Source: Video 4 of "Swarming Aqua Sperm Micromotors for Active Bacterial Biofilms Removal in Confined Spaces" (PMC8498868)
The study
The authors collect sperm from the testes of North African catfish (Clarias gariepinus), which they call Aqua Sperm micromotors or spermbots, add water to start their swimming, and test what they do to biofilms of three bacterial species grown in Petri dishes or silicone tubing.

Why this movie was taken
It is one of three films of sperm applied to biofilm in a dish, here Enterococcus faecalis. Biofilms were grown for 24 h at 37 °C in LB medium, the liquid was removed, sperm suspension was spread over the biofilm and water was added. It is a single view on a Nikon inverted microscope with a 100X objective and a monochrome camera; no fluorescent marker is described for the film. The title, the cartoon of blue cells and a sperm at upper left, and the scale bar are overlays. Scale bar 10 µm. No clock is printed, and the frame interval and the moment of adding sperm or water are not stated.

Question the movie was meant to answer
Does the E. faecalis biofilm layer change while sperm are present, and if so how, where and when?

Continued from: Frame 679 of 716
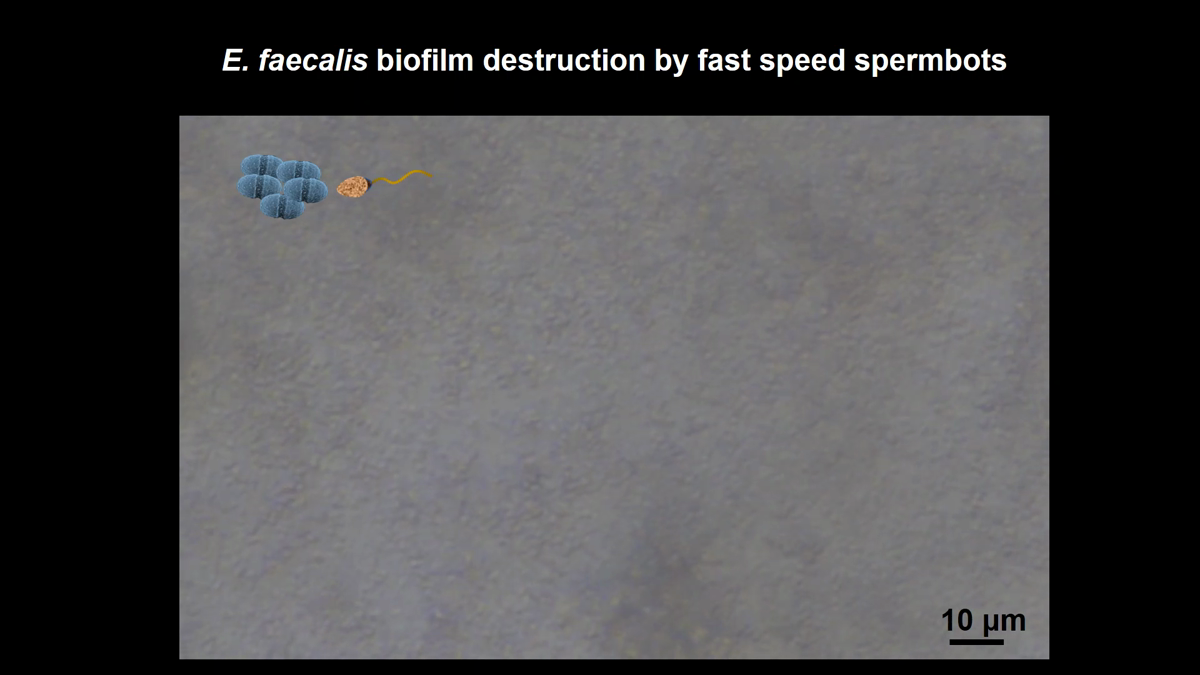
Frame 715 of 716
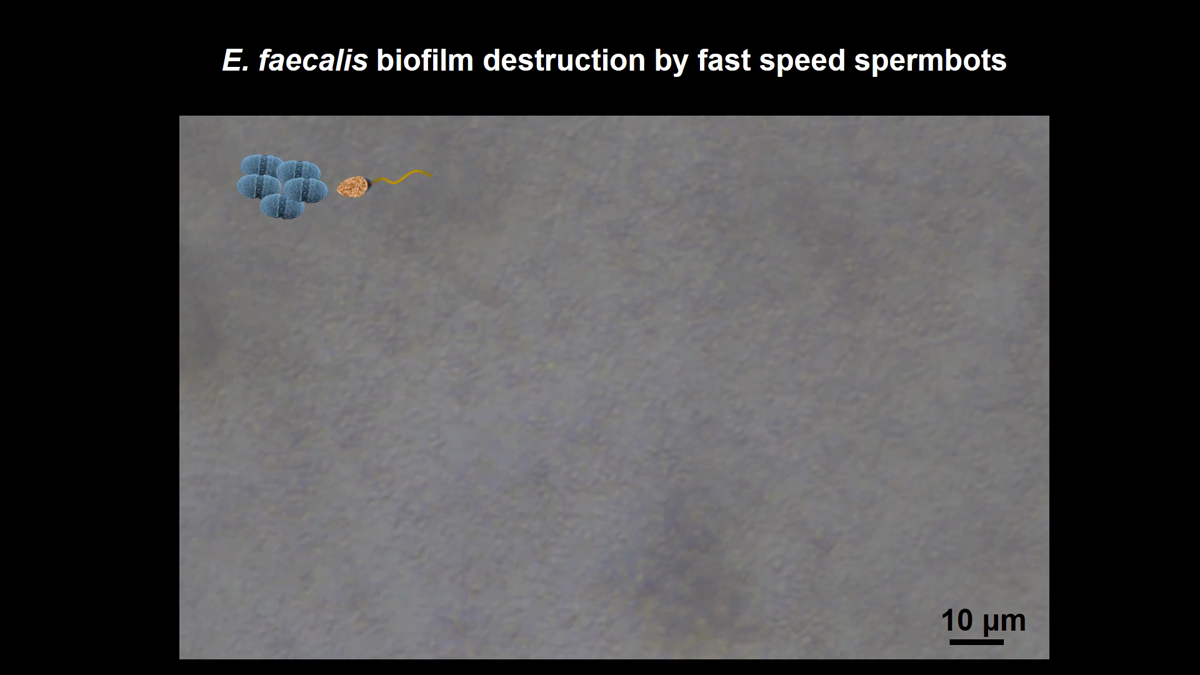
The *E. faecalis* layer ends the film closed and almost stationary, with two dark masses in view. The first, at the lower margin, keeps drifting without slowing, by about 4 µm toward the right and 3 µm further inward, several times the roughly 1 µm moved by the film. It becomes more compact and shows mottled grain inside, so it is probably an aggregate of cocci and matrix, or a fold, coming nearer to focus; a sperm clump is less likely but not excluded. The second enters at the left margin, darkening steadily until by frame 715 it is about as dark as the first. Its identity is equally open. Together they suggest that loose material is moving over or within a film that otherwise holds.

Right of centre, packed cocci partly regain their grain by frame 715, so the earlier softening there was probably overlying material or defocus.

Across the film the layer was first dragged and sheared, then came nearly to rest, with no lasting bare area. With no identifiable sperm and no sperm-free control, this view does not demonstrate the destruction its title claims.

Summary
*Enterococcus faecalis* cocci do not swim. In other work, pili, adhesins and a matrix containing extracellular DNA bind them to surfaces and to each other (PMC10380289, PMC3708956), so only an outside force should move them quickly. Water-activated catfish sperm could supply it through head impacts and flagellar shear, but so could flow from the added water.

Here the biofilm begins as a closed layer that hardly moves until about frame 60. It then starts to slide toward the right, fastest at about frames 160-205 (roughly 0.2-0.3 µm per frame), and has nearly stopped in its left and centre by about frame 345. Typical cells travel some 40-50 µm in all, less on the left and more on the right, so the film is sheared rather than the dish simply moving. At the peak, the cell pattern changes strongly between frames, then becomes stable again. A paler, sparse zone spreads from the lower left, forms a smooth core about 40 µm across by frame 273, and lies between slow and fast parts of the film. A faint shadow crosses from lower left to upper right at about frames 370-500, independently of the almost still cells. A dark mass enters at the lower margin from about frame 560 and another at the left margin from about frame 671.

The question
The layer clearly changes: it is mobilised between about frames 60 and 345, most strongly at its centre and right, and thins at least locally at about frames 259-345. It then settles, and cocci cover most of the field at frame 715.

Destruction is not shown. No lasting bare area opens and no clump is seen breaking away, although film moves out of view on the right. In the companion films of *S. aureus* and *P. aeruginosa*, an initially stable pattern breaks up and stays unstable for hundreds of frames; here stability returns, so this patch resists more or is loaded for less time. The role of sperm is not answered: heads about 2 µm wide are plain in the companion film of sperm in water, but none is identifiable here. Activation time is unknown, and none of the paper's films is a sperm-free biofilm control.

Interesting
1. Sliding rises, peaks and dies away, and the film does not return to its first position. A brief load on a viscoelastic film, leaving permanent deformation, would do this; modelled biofilms keep residual strain after flow stops (PMC9544383). The short motile life of freshwater fish sperm (PMC13565002) could set the duration, but so could a pulse of water. Confidence is high for the sliding and low for its cause. Matched films with motile sperm, immotile sperm and water alone, with the moment of addition recorded, would test it.

2. A small cluster stays fixed (frames 269-321) while cells some 15 µm away slide 5-10 µm, beside the growing pale region. The film may thin where it stretches between attached and loosened parts. Confidence is moderate. Tracking fluorescent bacteria in confocal stacks would show whether thickness falls there; DNase could test whether extracellular DNA holds the sheet together.

3. The crossing shadow moves about 1 µm per frame, and the later dark masses also outpace the film. They may be loosened biofilm or sperm aggregates drifting in the fluid; a change in the liquid surface could explain the shadow. Confidence is moderate that they move independently of the film, and low for their identity. Two-colour labelling of sperm and bacteria would identify them.

